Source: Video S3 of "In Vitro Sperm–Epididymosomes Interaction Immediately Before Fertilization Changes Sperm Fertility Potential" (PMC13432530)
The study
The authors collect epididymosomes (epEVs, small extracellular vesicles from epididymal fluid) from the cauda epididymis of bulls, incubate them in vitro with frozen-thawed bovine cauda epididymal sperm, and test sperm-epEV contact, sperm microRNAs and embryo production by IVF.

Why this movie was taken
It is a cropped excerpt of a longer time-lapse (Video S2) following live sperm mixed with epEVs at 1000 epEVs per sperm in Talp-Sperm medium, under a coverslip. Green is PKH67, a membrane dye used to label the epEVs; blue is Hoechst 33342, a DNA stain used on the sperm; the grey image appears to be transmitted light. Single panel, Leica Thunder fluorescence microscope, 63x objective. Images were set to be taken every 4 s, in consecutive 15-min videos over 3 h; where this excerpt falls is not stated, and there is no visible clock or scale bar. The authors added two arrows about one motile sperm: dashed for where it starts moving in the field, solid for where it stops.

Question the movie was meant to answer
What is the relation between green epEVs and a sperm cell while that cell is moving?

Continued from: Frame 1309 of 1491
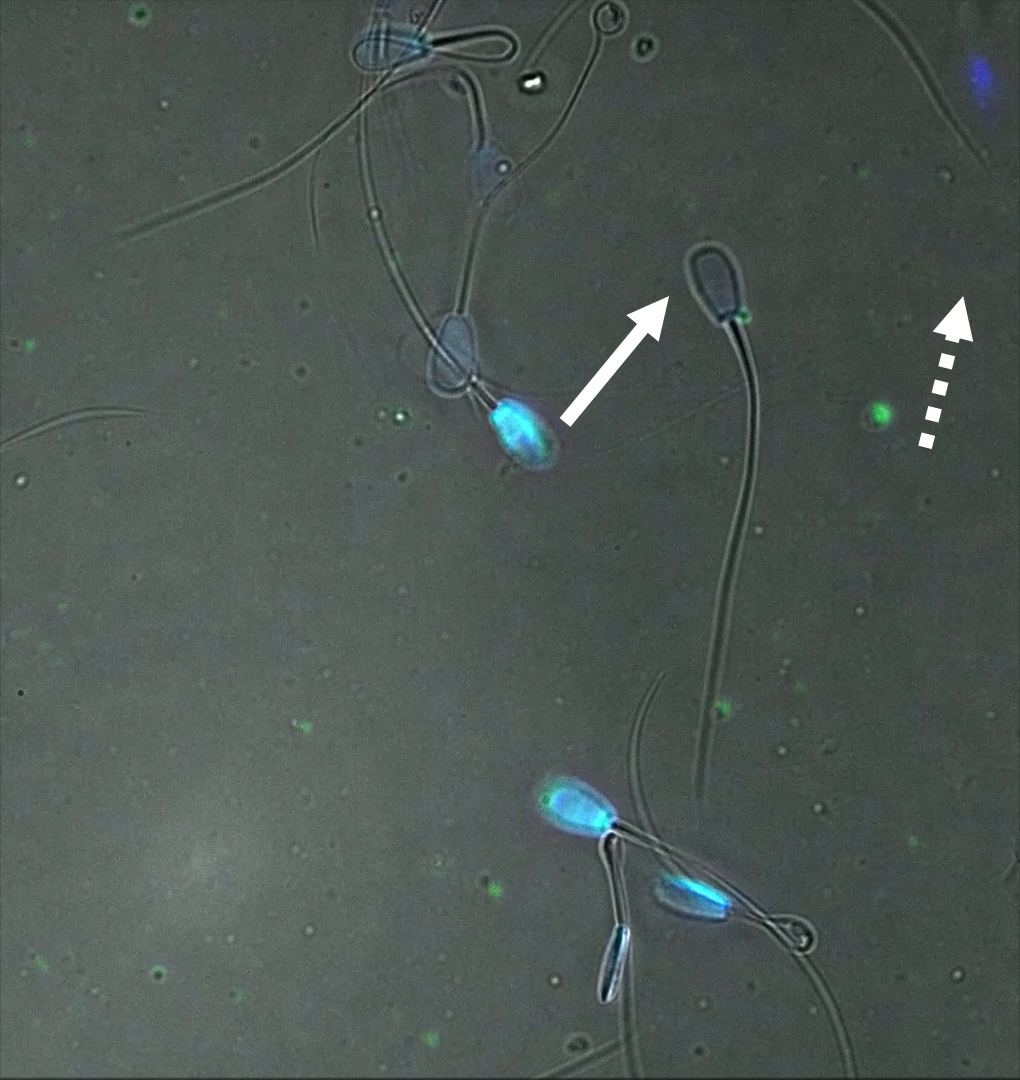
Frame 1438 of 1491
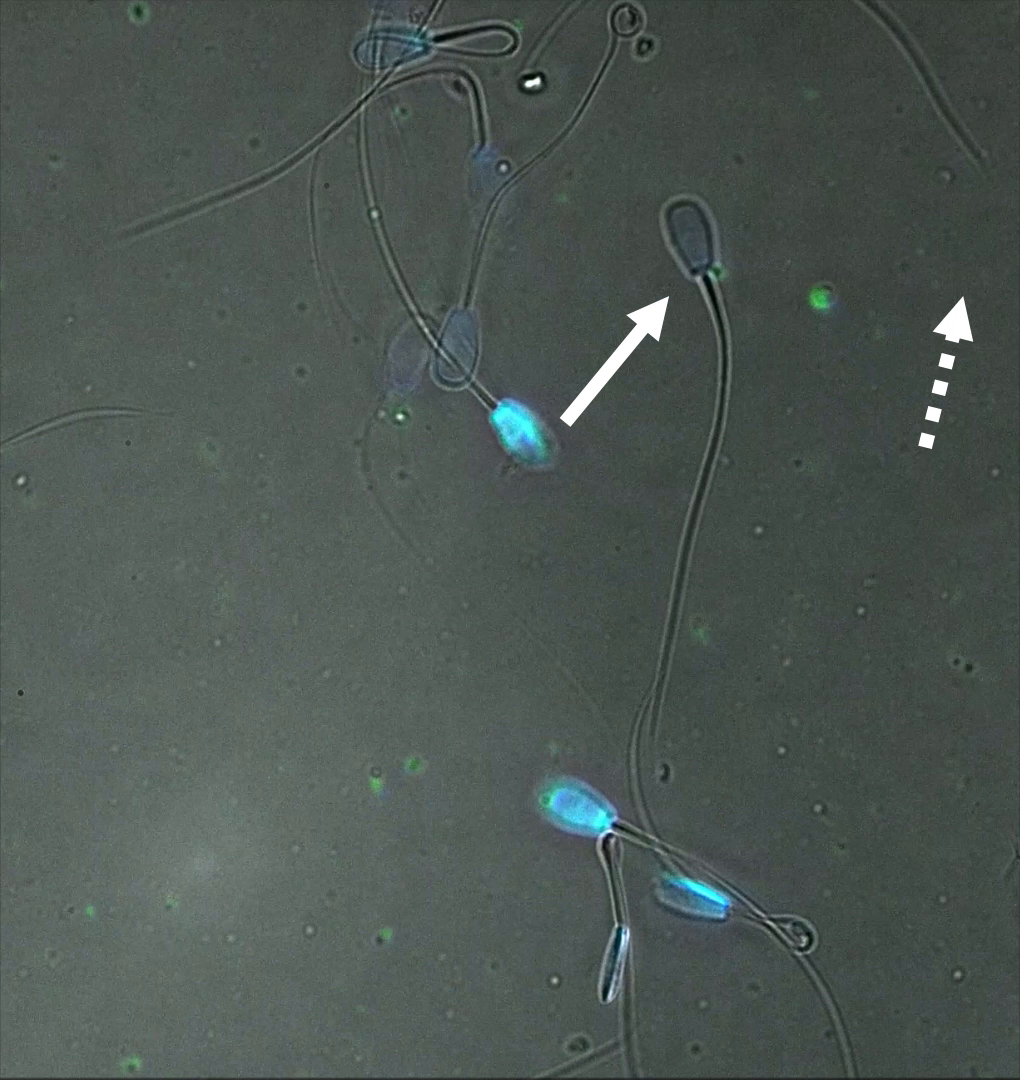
The carrier sperm has probably nearly stopped propelling itself, yet its PKH67-labelled material stays at the neck, on the same flank, in every distinct image. It advances about two-thirds of a head-length, while the nearby large free particle drifts about one and a half or more in broadly the same direction. Flow alone could therefore account for its progress, consistent with the authors marking its stop here. The shallow S of the flagellum changes little, and its distal part comes beside a held sperm's tail, which may brake or bend it; fading ATP or glass drag are alternatives.

The free PKH67 particle near the carrier's distal tail probably drifts past and ends clear of it, again favouring passing contact.

The sperm lodged beside the upper held heads stays trapped but not still: it pivots, its tail swinging round to the opposite side of the held cells, and its pale nucleus becomes visible. The PKH67 particle beside it was already there, so it is not evidence of carriage. The motionless lower head retains its spot.

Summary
Cauda sperm have essentially silent nuclei and are thought to gain membrane components and small RNAs from epididymosomes. Here freeze-thawed sperm meet PKH67-labelled vesicles, mostly seen as free particles up to about 3 µm, probably clusters or dye aggregates. The cells divide into held sperm, some still flexing, and swimmers. By frame 139 a swimmer enters at the dashed arrow, and from about frame 160 a PKH67 spot travels beside its nucleus. It makes roughly one full loop, over 300 µm, always turning the same way, and by frame 865 the spot is resolved at the neck. Its headway falls in steps, from about 8 µm per image at first to 4 by frame 445, a little over 2 after crossing a held tail near frame 600, and under 1 by the end. The spot survives another sperm's close pass (frames 889–913), fades to a trace at 964–1024, and is back by 1045 on the same flank. Free particles drift about 1 µm per image in one direction throughout; the carrier ends up heading the same way, so flow increasingly explains its last advance. Free particles met held tails only transiently, a motionless head kept its spot, and another slow swimmer became trapped among held cells. The excerpt holds 113 distinct images, about 7.5 min if taken every 4 s.

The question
The movie answers partly. It shows clearly that PKH67-labelled material can stay with a moving sperm: the spot follows the cell almost from its entry at the dashed arrow to its stop at the solid arrow, nearly always on the right flank, through turns and a close encounter, while free particles drift independently. The gap around frame 988 is probably a partial roll or slight defocus, since the spot returned at the same site. Contact was already present when the carrier could first be resolved, so its formation was not seen. Nor does the movie show that the material is intact epididymosomes, or that fusion or RNA delivery occurs; PKH dye alone can form particles without vesicles (PMC7293335). One carrier, with several swimmers lacking resolvable PKH67, gives no frequency.

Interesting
First, the carrier's PKH67 sits on one flank of the neck, with a much fainter second spot on the opposite side of the head (frames 1060–1144). The neck site is fairly certain; its meaning is not. Dye-labelled bovine epididymosomes load the acrosome and midpiece (PMC3681974), so it could be a docking site next to the midpiece, or a droplet remnant holding dye. Electron microscopy of gold-labelled vesicles, droplet markers and a vesicle-free PKH67 control would separate these.

Second, the slow, well-focused carrier has weak Hoechst signal, whereas several held heads are bright and show PKH67 signal. That signal stays level while their Hoechst fades, so spill from Hoechst is unlikely to explain all of it. Bovine epididymosomes transfer more dye to dead sperm (PMC3681974), so damaged membranes may admit more of both; moderate confidence at best, since fast swimmers also had bright nuclei. A viability stain with per-cell quantification would test this.

Third, the carrier slows more than tenfold while keeping its spot, and faster passers-by show none that is resolvable (frames 445, 865, 1069). Because it already carried the spot at its fastest, the load is unlikely to be what weakened it; fading ATP, freeze-thaw damage, the glass and the held tail it crossed are likelier. Confidence is low, because blur hides spots on fast cells. Fast simultaneous two-channel tracking of many sperm, with and without vesicles, would test this.

